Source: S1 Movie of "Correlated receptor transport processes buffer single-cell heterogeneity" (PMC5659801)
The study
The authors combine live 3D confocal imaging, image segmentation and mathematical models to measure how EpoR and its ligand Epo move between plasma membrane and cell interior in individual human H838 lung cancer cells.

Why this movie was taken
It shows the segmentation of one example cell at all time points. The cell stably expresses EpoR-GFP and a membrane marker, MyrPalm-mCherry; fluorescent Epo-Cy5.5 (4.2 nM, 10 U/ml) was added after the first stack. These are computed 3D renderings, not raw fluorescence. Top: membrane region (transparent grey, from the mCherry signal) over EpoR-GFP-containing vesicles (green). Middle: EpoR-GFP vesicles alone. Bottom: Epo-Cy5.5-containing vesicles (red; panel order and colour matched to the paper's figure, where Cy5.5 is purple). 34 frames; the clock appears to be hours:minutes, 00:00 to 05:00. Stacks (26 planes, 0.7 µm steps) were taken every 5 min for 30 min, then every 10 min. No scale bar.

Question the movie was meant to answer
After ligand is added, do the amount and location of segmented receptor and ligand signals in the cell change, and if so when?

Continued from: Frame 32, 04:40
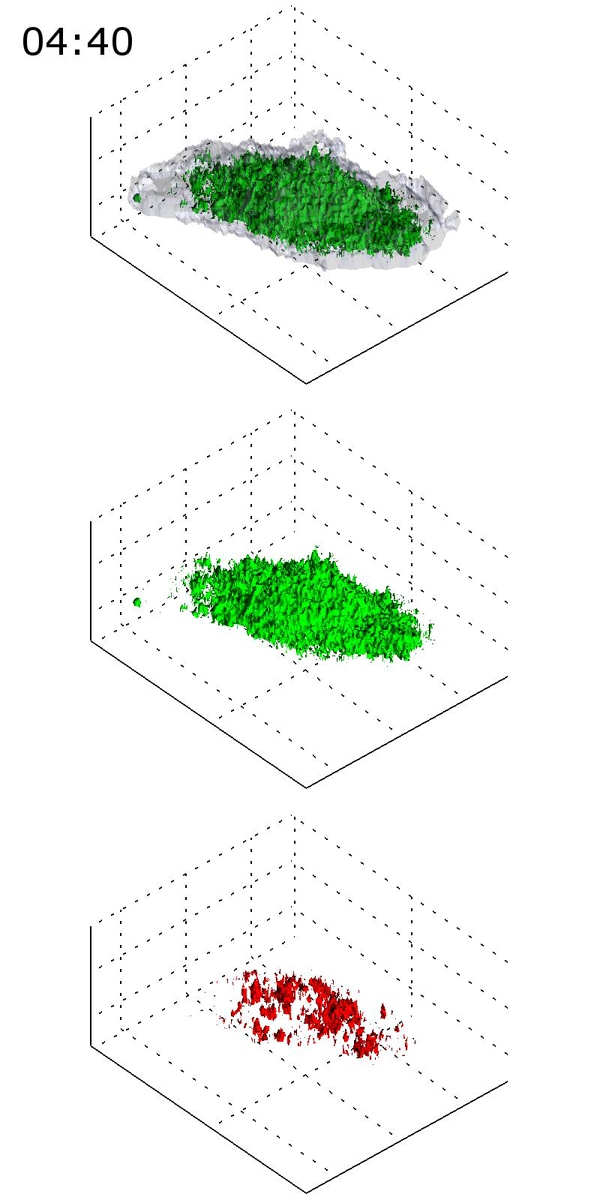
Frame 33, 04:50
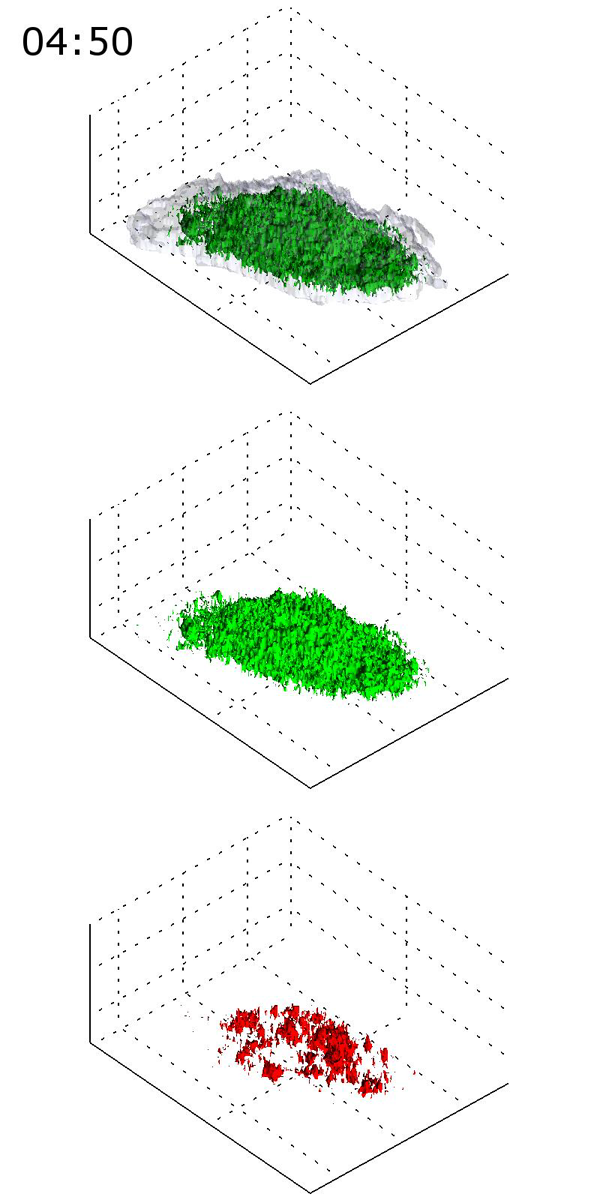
The cell's Epo load steps up again after an hour near one level. Epo-Cy5.5 covers about a sixth more area than at 04:40, and the main depot merges with neighbouring clusters into a larger mass, with an arc or broken ring still surrounding a small ligand-poor space. Uptake may still exceed loss, or dye may be building up in lysosomes. Endosomes and lysosomes are probably crowding and fusing there. EpoR-GFP coverage rises only 1 to 2%, so the step is not a general enlargement of the rendered cell, but the cell lies lower in the imaged volume in this stack and a shift in focus could alter Epo detection.

The EpoR store remains dense, so ligand has still caused no visible net depletion. The lone EpoR-GFP cluster at the membrane boundary near one tip is gone. It may have moved inward, fused with the membrane and dispersed its receptor, or dimmed below threshold. Having lasted only one stack, it is weak evidence for recycling or delivery.

The MyrPalm-mCherry outline looks smoother and its underside is rendered faintly, as if cut off at the base of the stack, so this need not mean that the cell flattened.

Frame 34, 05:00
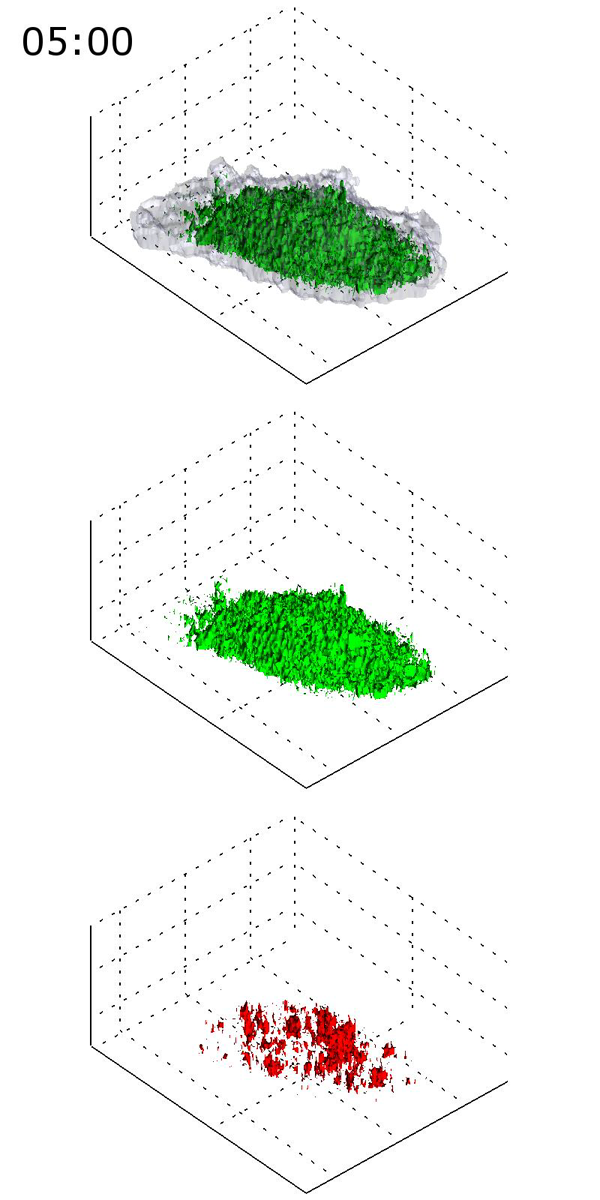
The cell ends five hours with ligand holding the larger Epo load it reached at 04:50. Epo-Cy5.5 coverage falls by only a few per cent while the main depot persists and neighbouring clusters break into smaller pieces, scatter toward both ends and blur the ligand-poor space. Endosomes and lysosomes are probably still separating and regrouping; the blurred space neither supports nor rules out a nucleus.

The EpoR store remains dense, but its clump near one tip loosens into fragments, a few reaching into a new MyrPalm-mCherry bump. These could be vesicles entering a small ruffle or bleb, though one stack cannot show delivery to the surface. The bumps' return makes the smoother outline at 04:50 look like passing variation.

Over the movie, segmented Epo forms clusters by 00:25, builds fastest until about 01:20, and then keeps rising more slowly and in steps, with coverage nearly doubling between 01:50 and 05:00. EpoR coverage also rises from about 00:40, ending roughly half to two-thirds above its start, and is never visibly depleted, consistent with receptor replacement sustaining uptake. Without an Epo-free control, that gain cannot be credited to ligand.

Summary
This H838 cell starts with a large internal EpoR-GFP store (00:00). In other work, less than about 10% of EpoR reaches the surface [PMC3701640], where turnover replaces receptors that carry Epo inward. Segmented Epo-Cy5.5 is absent at first, barely detectable at 00:15 to 00:20, and forms small clusters by 00:25. These multiply and enlarge, with a major central depot by 01:00 to 01:10 that persists while smaller clusters regroup around it. Endosomes and lysosomes are probably moving, fusing and separating there.

Epo keeps accumulating to the end, but more slowly. Its covered area nearly doubles between 01:50 and 05:00, at about a third of the earlier rate and in steps, with a level stretch from 03:40 to 04:40 and a further rise at 04:50. Uptake would then still exceed recycling and degradation, or dye is retained in lysosomes.

The EpoR store, patchy and steady for the first half hour, expands from about 00:40, most quickly until about 02:20 and slowly afterwards. Its covered area ends roughly half to two-thirds above the start, while the MyrPalm-mCherry silhouette grows by less than a tenth. Ligand causes no visible depletion.

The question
Yes for ligand, and yes for segmented receptor, though its cause is open. The cell has no segmented Epo at 00:00, small clusters by 00:25, a central depot by 01:10 and more, wider-spread compartments at 04:00 and 05:00, so both amount and location change. The fastest visible rise is between about 00:30 and 01:20.

Segmented EpoR fills more of the cell, from about two-fifths of its silhouette at the start to about three-fifths by 02:50. Whether Epo causes this is unanswered: there is no Epo-free control, and bleaching or threshold drift could enlarge segmented volume without adding receptor. Covered area in projection is neither volume nor molecule number, surface receptor is not shown separately, and this is one cell.

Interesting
First, the EpoR store fills its receptor-poor gap by about 02:00 and does not visibly reopen it. This could mean synthesis outpacing loss, or spread over the nucleus. I am confident of the segmented change, but not of its cause; the increasingly uniform, spiky texture could be noise. Compare raw summed GFP with and without Epo, and with cycloheximide.

Second, Epo compartments often surround a ligand-poor space (02:50, 03:40, 04:40), which shrinks as clusters multiply and is blurred at 05:00. They may be endosomes and lysosomes around the nucleus. I am moderately confident of the pattern and less of its identity. Add a nuclear dye, Rab7 or LAMP1 markers, and nocodazole.

Third, Epo covers only about a third as much area as EpoR even after five hours. Much receptor may remain in ER or Golgi, unexposed to ligand, though different detection thresholds could exaggerate this. Two isolated EpoR clusters, at 03:40 and 04:10, coincide with Epo for one stack each, hinting at shared vesicles. I am moderately confident of the area difference and less of the sharing. Measure raw-voxel colocalisation with organelle markers, and pulse-label surface EpoR.

